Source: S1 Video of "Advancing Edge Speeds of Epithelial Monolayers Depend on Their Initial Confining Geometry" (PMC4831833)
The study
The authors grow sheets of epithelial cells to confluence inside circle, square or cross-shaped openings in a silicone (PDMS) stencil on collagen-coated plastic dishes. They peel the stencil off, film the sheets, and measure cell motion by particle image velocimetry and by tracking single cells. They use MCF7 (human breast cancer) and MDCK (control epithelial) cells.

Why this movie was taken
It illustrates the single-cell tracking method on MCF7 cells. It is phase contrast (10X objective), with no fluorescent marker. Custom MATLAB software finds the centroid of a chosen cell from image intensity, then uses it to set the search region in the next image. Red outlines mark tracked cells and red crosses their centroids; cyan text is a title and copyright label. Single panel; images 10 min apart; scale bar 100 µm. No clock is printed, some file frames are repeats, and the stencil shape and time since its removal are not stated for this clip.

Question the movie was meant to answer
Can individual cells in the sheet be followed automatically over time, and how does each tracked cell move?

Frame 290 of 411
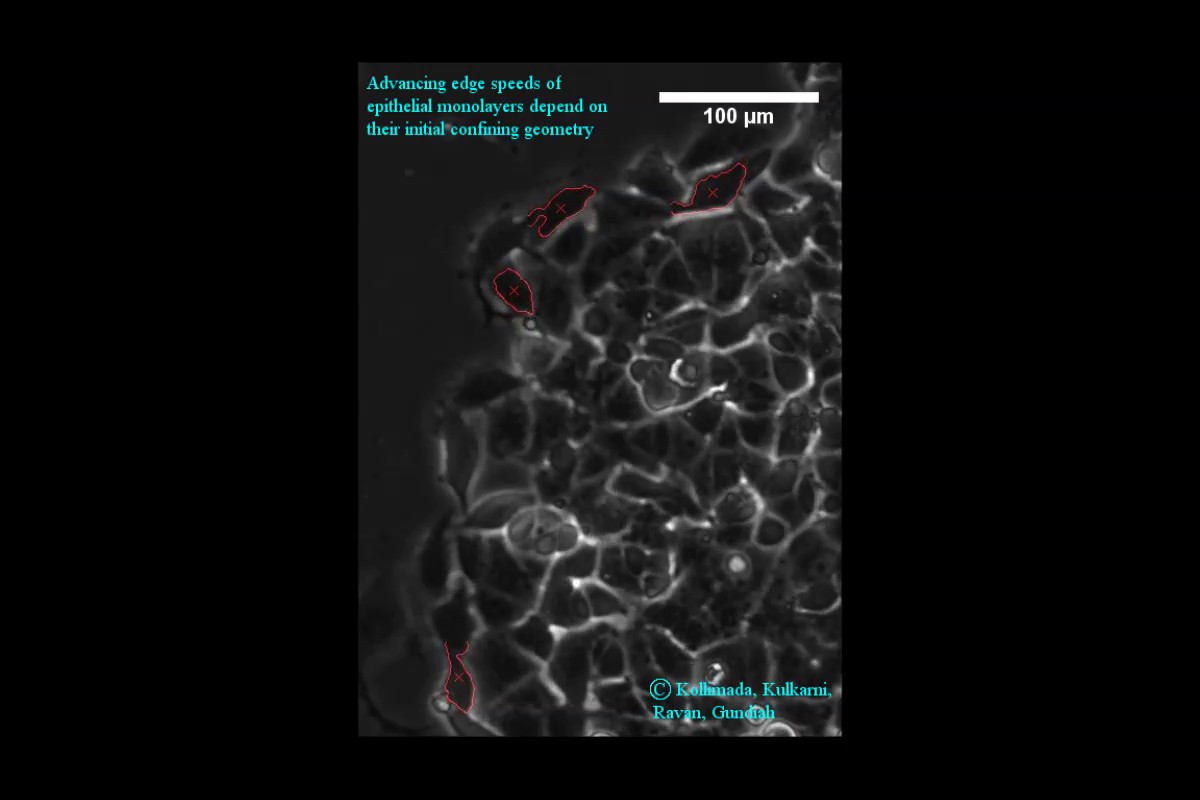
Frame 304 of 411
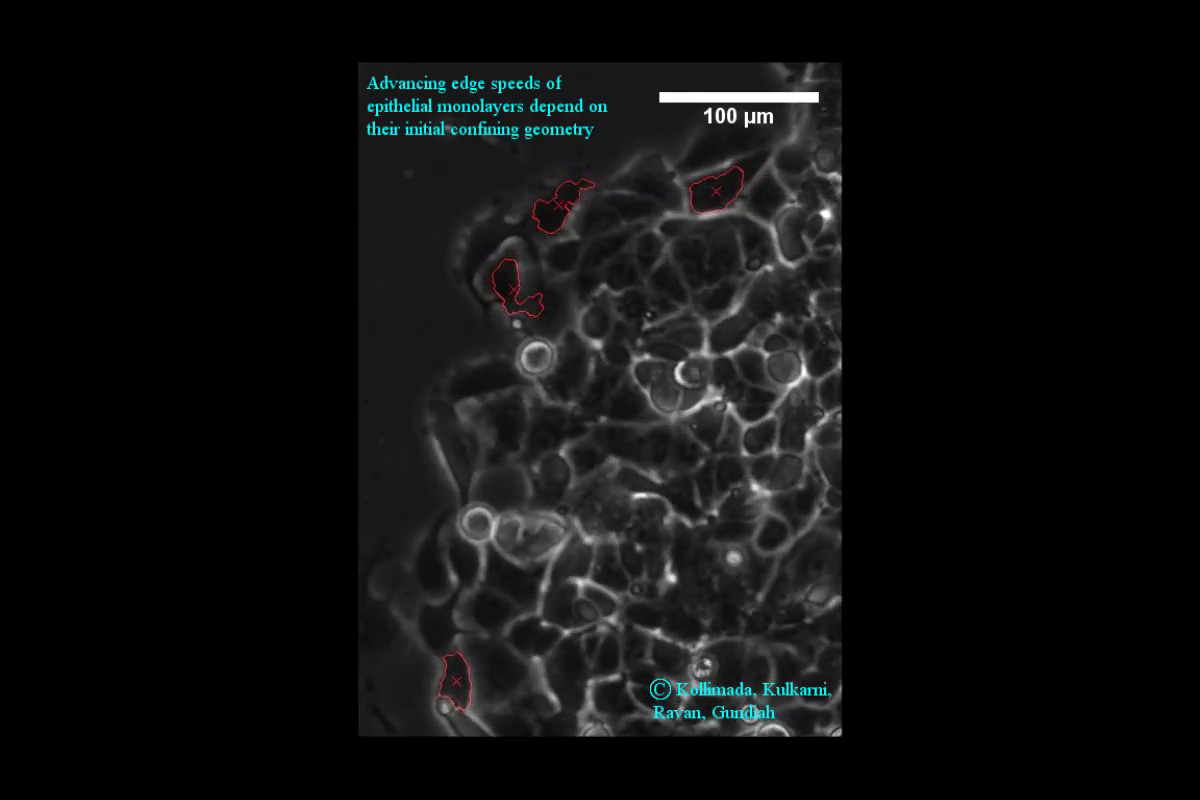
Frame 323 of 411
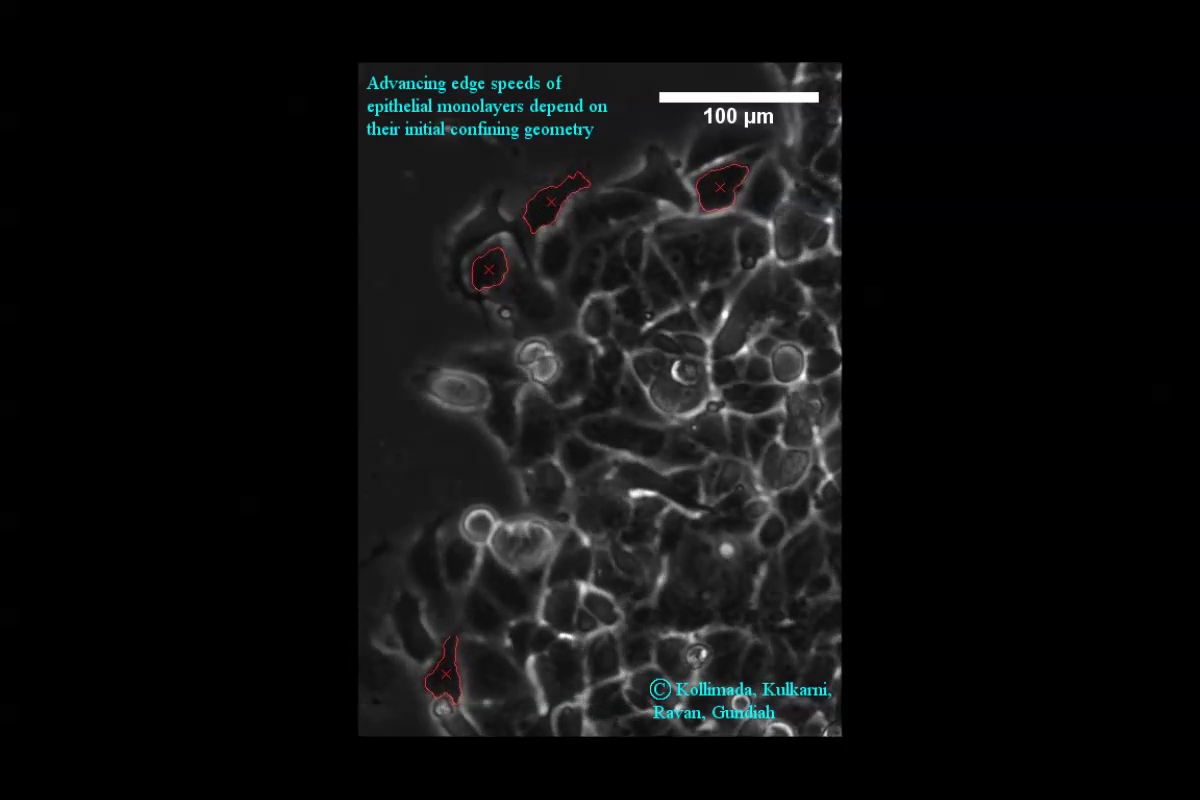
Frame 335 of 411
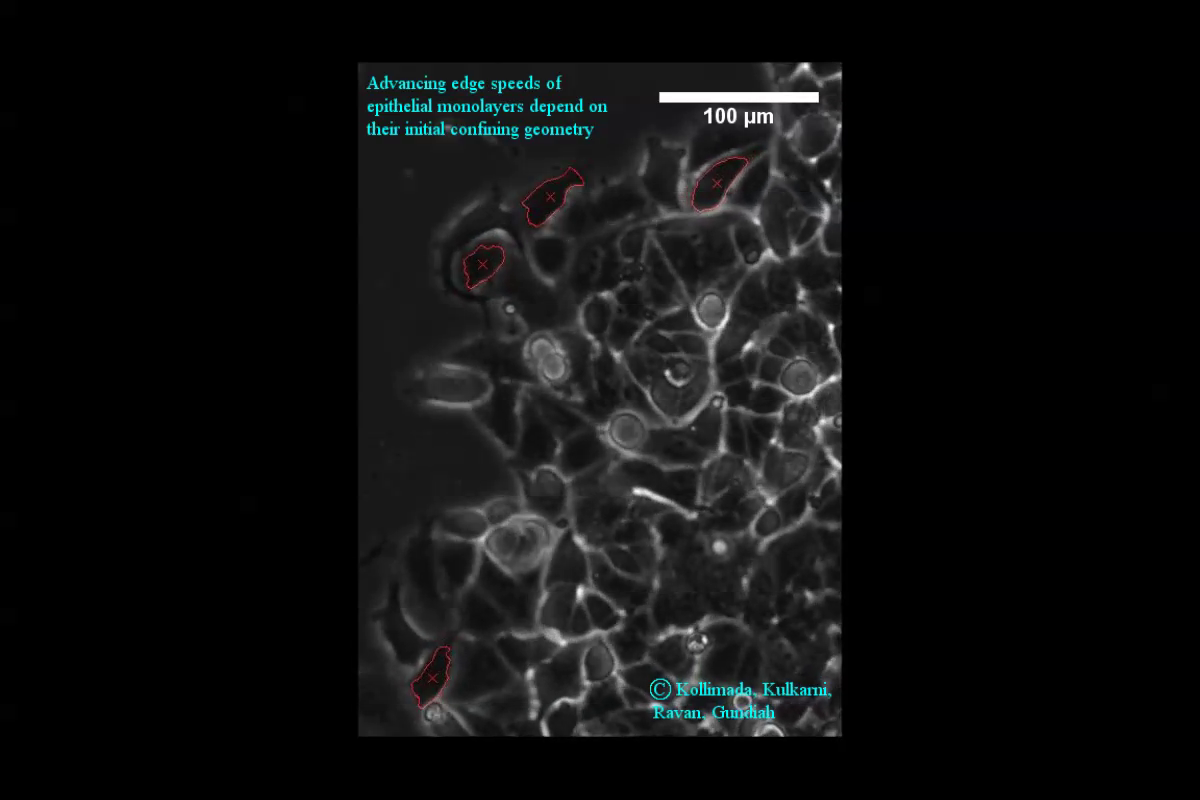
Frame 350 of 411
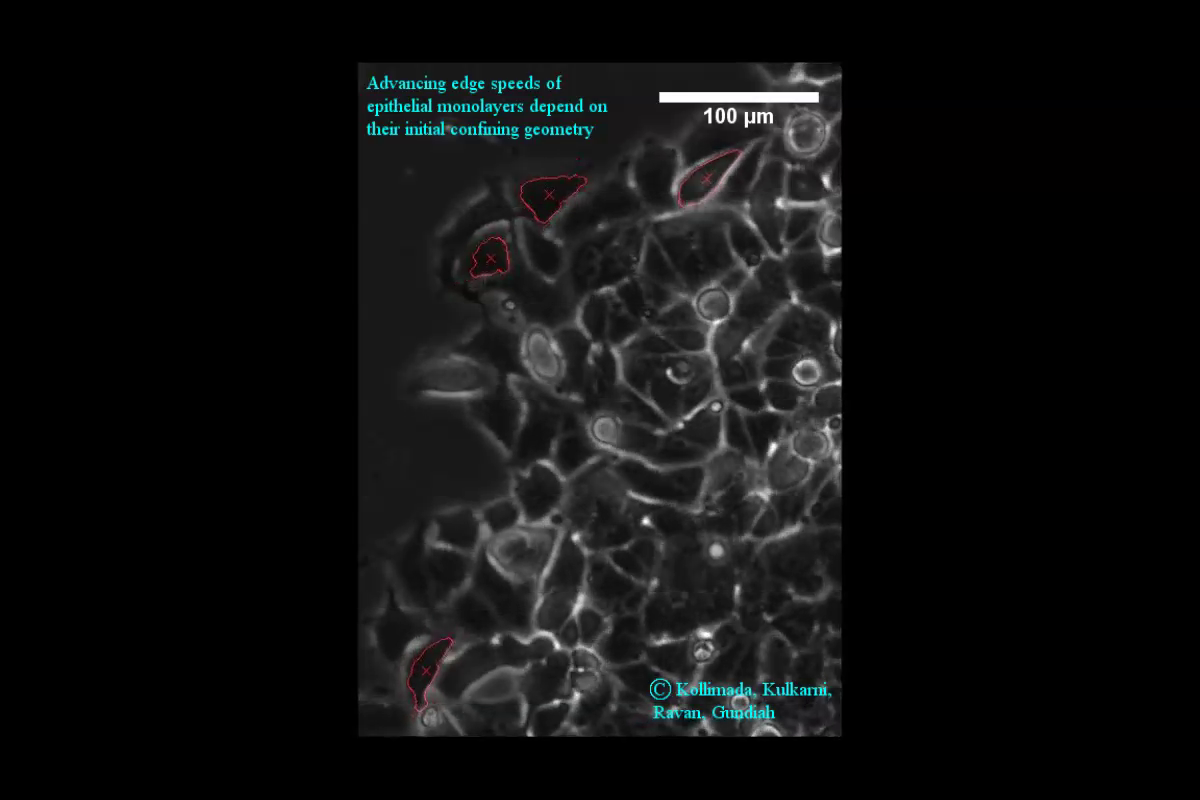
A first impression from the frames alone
The bridging cell's tether breaks next to a neighbour in mitosis, suggesting the dividing cell was the weak anchor. Seen: by 304 the cell at the lower end of the bridge has become a bright sphere, and by 316 the bridging cell is joined to it only by a thin tether. By 323 the tether is gone and the bridging cell has gathered toward the upper lobe. By 328 the sphere shows two bodies, so it was in mitosis. Established: mitotic rounding remodels substrate adhesions and can load or weaken junctions with neighbours. Inference: the front may have torn where a dividing cell lost grip under tension, so one division would have turned a closed pocket into an open notch. The notes discuss mitosis or contractility of the bridging cell itself, not its anchor.

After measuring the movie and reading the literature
Cell bridge snaps after its anchor rounds up
In one event at the edge of a spreading breast-cancer cell sheet, a small hole that had been closing grew suddenly when a cell on its rim rounded up to divide, and the cell bridging the hole's open side thinned to a thread and let go about 90 minutes later; whether the division caused this is untested.

The decisive test is out of reach: this clip holds one such rupture, so no enrichment beside dividing cells can be measured, and the only tension test available, recoil of the anchor when the thread broke, was negative. What follows is one well-resolved sequence; its cause is untested.

At the edge of this MCF7 sheet a front cell spans the open side of a small cell-free pocket. Its lower end rests on a flat cell that forms the pocket's floor. With repeated file frames removed, the reader's order of events is right. The flat cell becomes a sphere within one 10-min step. The bridge is a thin stalk by 60 min and is gone at 90 min. The sphere shows two bodies at 130 min.

Measurement adds a reversal the reader did not report. For 150 min before rounding the pocket was closing, its clear core shrinking from about 390 to 209 square micrometres. In the step when the anchor rounded it jumped to about 400, then grew until it opened. The jump survives four threshold settings. The bridge's neck held nearly steady for 100 min and then thinned at about 12 micrometres per hour.

Other measurements go against a causal reading. The neck had already lost about a third of its width two to three hours before rounding. The largest change in the bridge was detachment of its own inner border, 50-60 min after rounding. Of six rounded cells near the front inspected by eye, only the anchor was followed by a tear, and during one division beside the pocket floor the pocket kept shrinking. None of the other five anchored a thin bridge, so they show that rounding is not sufficient but are not matched controls.

I put about even odds on rounding having tipped an already precarious bridge, and a third on independent retraction. If rounding mattered, loss of the anchor's spread footprint fits better than a weak junction: the thread stayed attached for 80 min, and mitotic MCF7 cells adhere less to matrix but more to neighbours (PMC10104879). That paper has no sheet front, so the time-resolved case is what remains new.

The source paper uses the film only to illustrate tracking. Six of its figures were opened; none links a rupture to mitosis, though fixed MDCK cells in Fig 14B show holes spanned by thin bridges. Its other films are too coarse in time to test repetition.

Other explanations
1. The bridging cell retracted on its own and the mitosis is coincidental (about 33%). For: neck thinning began before rounding; inner border detached before the thread broke; no sphere recoil. Against: 100-min near-plateau, then a change of rate at rounding.
2. Geometry only: the rounded cell vacates area, so the pocket enlarges, without mechanical role in rupture (about 12%). For: the +172 to +196 um2 step is what a withdrawn footprint gives. Against: thinning and pocket growth continue for about an hour while the sphere stays put.
3. A shared trigger: an upper-lobe cell also rounds at r122 (about 4%).
4. Artefact of repeats, codec or halo (about 1%); the events persist over many images after repeats are removed.
Counter-cases by eye, 5 of 6 without a tear: a cell in the cluster beside the pocket floor (bright at about r106-r114, two bodies by r116), during whose division the pocket kept shrinking; upper-lobe cell r122-r134; lower-left cell about r147-r160; mid-left cell about r72-r81 (two bodies not clear); the bridging cell itself from r157 (no division seen). None was the anchor of a thin bridge, so they show rounding is not sufficient but are not matched controls.

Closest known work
Nearest opened: PMC10104879 (passages). Same: mitotic cells including MCF7 and MDCK adhere poorly to matrix but strengthen adhesion to neighbours. Differs: single-cell force spectroscopy, no front, hole or rupture. Left as new: one time-resolved case of a rim cell rounding, a pocket reversing from closing to growing, and its bridge failing.
PMC5505699 (passages): mitotic deadhesion and rounding lets dividing epithelial cells enter neighbours, shown also in Cdc42-depleted MCF7. Differs: engulfment, not tearing.
Openings only: PMC7132200 (E-cadherin lowered in rounding fly cells); PMC9106588 (focal adhesion disassembly at mitotic entry); PMC7614879 (Ras severs mitotic retraction fibres); PMC11744050 (alpha-catenin and barrier leak in mitosis); PMC13469578 (hole formation model); PMC4309897 (gap closure).

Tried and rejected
Sphere recoil as a tension test: came out negative. Automatic count of rounded cells by ring template: 447 tracks, most of those displayed being ordinary borders or halos, unusable, so counts are by eye. Pocket mask before r106 and after r131: seed off target or leaking; post-rounding slopes not quoted. Enrichment statistics: impossible with one rupture. Other movies: too coarse. Upper-lobe sphere as the anchor: rejected, not on the tether. Bridging cell in mitosis at rupture: unlikely, it re-elongates and becomes a bright sphere only about 4 h later. Literature searches for tears beside dividing cells: no direct match in titles and abstracts of open papers, which is weak evidence of absence.

